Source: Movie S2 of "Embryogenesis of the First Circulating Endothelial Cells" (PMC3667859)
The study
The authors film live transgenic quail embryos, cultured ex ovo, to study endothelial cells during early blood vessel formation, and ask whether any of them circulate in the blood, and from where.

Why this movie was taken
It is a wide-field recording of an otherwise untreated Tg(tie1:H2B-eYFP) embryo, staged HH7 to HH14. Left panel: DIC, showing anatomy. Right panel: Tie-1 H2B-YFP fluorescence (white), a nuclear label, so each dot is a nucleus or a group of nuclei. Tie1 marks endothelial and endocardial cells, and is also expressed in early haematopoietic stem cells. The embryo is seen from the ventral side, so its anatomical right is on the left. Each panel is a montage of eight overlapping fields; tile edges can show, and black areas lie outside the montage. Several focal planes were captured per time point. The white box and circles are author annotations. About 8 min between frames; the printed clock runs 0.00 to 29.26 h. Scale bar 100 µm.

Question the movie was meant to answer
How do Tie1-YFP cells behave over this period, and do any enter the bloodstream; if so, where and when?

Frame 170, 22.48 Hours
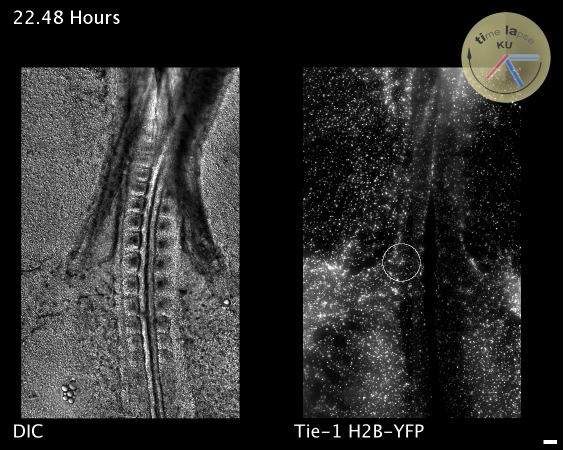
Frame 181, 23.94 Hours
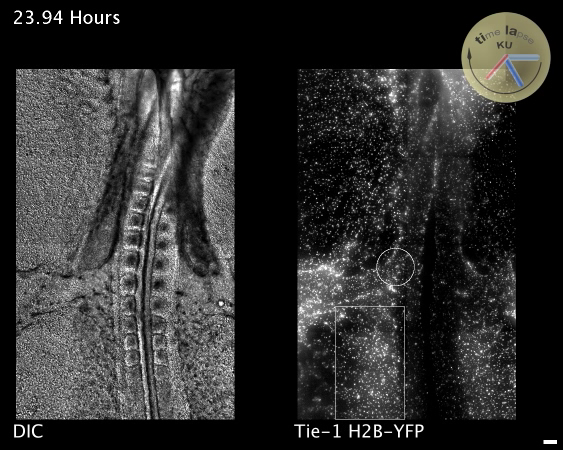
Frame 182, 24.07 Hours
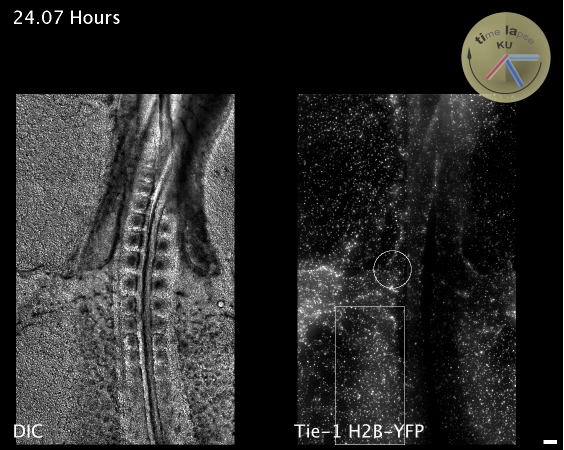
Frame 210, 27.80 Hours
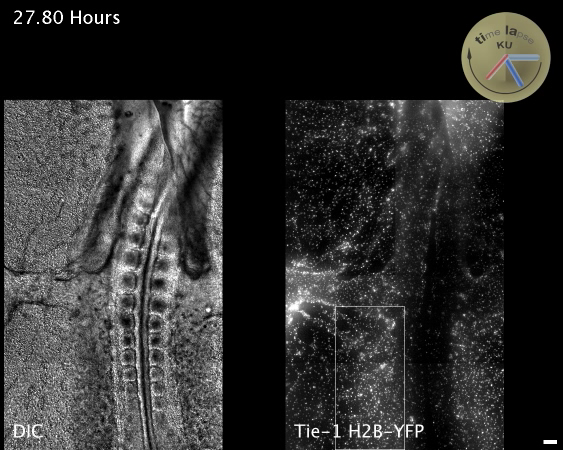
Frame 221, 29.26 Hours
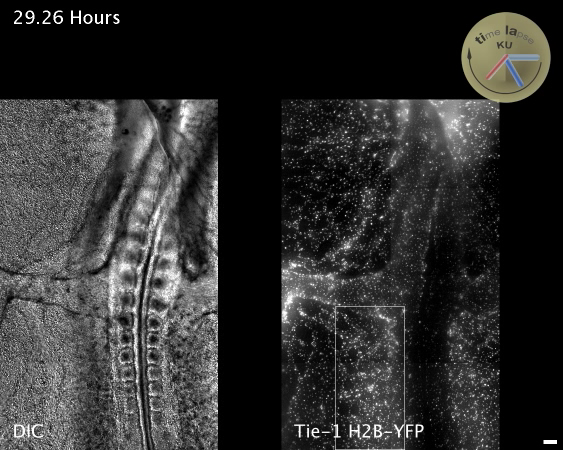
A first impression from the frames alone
A large Tie1-positive cluster travels away from the axis in steps, splits and vanishes. Notes and frames: a bright cluster appears beside the axis at 28.33 h, covers about 165 µm in 24 min, splits on the way and is gone by 28.86 h. Neighbouring nuclei shift less than about 10 µm per frame. Free blood should cross this distance within one 8-min interval, and ordinary endothelial migration should be much slower, so the pace is intermediate. Inference: a multicellular clump rolls along a plexus channel, catching and breaking apart, and may re-seed the wall. The net speed could hide fast jumps between long stops. Separate clusters that happen to be sampled in sequence could also look like one moving cluster.

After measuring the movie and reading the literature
Loose vessel-cell clump drifts outward and fades
In a living quail embryo a bright clump of vessel-lining or early blood cells appears beside the body axis, shifts about 170 µm outward over three 8-minute steps, dims, shows as two spots in one frame and is then gone, which fits the stop-and-go transport of cell clumps by early blood flow that the authors already describe.

Three things this movie cannot settle come first. Frames 8 minutes apart cannot prove that one clump is seen throughout, no lumen is resolved, and a test of break-up did not support it.

What is seen is one event. In the right-hand plexus beside the youngest somites, a compact cluster of Tie1-YFP nuclei is absent at frame 213, bright at 214, lies progressively elsewhere in 215-217, first caudally and then laterally, and is gone by 218. The net shift is about 170 µm in 24 minutes, while the field drifts by less than one pixel per frame and neighbours stay put. Frame 216 shows two peaks, and excess fluorescence falls from 8430 to 3854 units.

The event is not alone. Of 35 bright detections in the box, 21 have a displaced partner in the next frame, 17 of them further from the axis, and 17 of 21 are dimmer than before. Backwards in time only 7 of 18 are dimmer, so the dimming follows time's direction. Displaced links are 2.7 times as frequent as in shuffled frame order. The run at 214-217 is rare under shuffling (p=5e-5) only with a threshold chosen afterwards; without it p is 0.09.

Some results point the other way. Two peaks are as common backwards (6 of 18) as forwards (7 of 21), so the split may be two neighbours. Fourteen of 35 detections stay or have no partner. The embryo's other side has linked transients too, without clear direction.

The mean pace, 0.13 µm per second, lies above the paper's endothelial motility (0.01) and its slow rolling cell (0.04), and far below blood flow. A clump carried by flow and repeatedly held fits best, but rolling, flow as the cause and re-seeding of the wall are untested. Cell identity is open too: some Tie1-YFP blood cells are becoming erythroblasts. One verified similar clump occurs in Movie S3, of four other movies opened.

The paper already reports this behaviour. It defines saltatory movement of cells or clusters, points to aggregates in this white box, and describes shedding by shear, trapping by vessel calibre and bottlenecks. Figures 3 and 7, the two opened, show other embryos. Left over are one track, one speed and a possible split. Break-up of clusters at branch points is known for tumour cells in devices. The event is real, ordinary in this embryo, and scores low.

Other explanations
1. Different clumps caught in turn at nearby places (about 15%): for, many transients pass, shape changes each step, flux rises in 2 of 8 bright links and two-peak counts do not favour break-up; against, frame-order tests and empty frames 213 and 218 here. 2. Clump outside vessels, such as an aggregate on the ventral surface (about 5%): no DIC counterpart, but DIC is coarse. 3. Choice of focal planes (about 3%): each frame is composed of algorithm-selected planes from 7-9 planes 10 µm apart; that could dim or hide the clump, but neighbours stay in place, so it cannot make the shift. 4. Active migration (<2%): more than ten times the motility the paper gives. Drift: rejected.

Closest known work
PMC3667859 (source, opened): same embryo, box and behaviour; left over are only one clump's track, its speed and a possible split. PMC2939056 (opened, passages only): same transgenic quail, endothelial movement within aortic walls and network remodelling; no drifting clump in passages read. PMC13197843 (opened, passages only): tumour-cell clusters come apart at capillary bifurcations in devices; same idea, other cells and system. PMC3195083 (abstract opening only, not opened): circulating endothelial cells in quail-chick chimeras.

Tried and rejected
Drift rejected (at most 0.7 px/frame). DIC counterpart sought, none resolved. Went against the reading: two-peak frequency equal forwards (7 of 21) and backwards (6 of 18); flux rises in 2 of 8 bright links, including 1.09 from the brighter peak of 216 to 217; unthresholded run test p=0.09; opposite side without clear direction, and not a clean negative control because it also has linked transients (2 links, p=0.0045; 5 of 8 above 80 displaced); 14 of 35 detections above 60 stay or have no partner. The automatic S3 track list jumps between objects; only frames 293-300 were checked by eye.

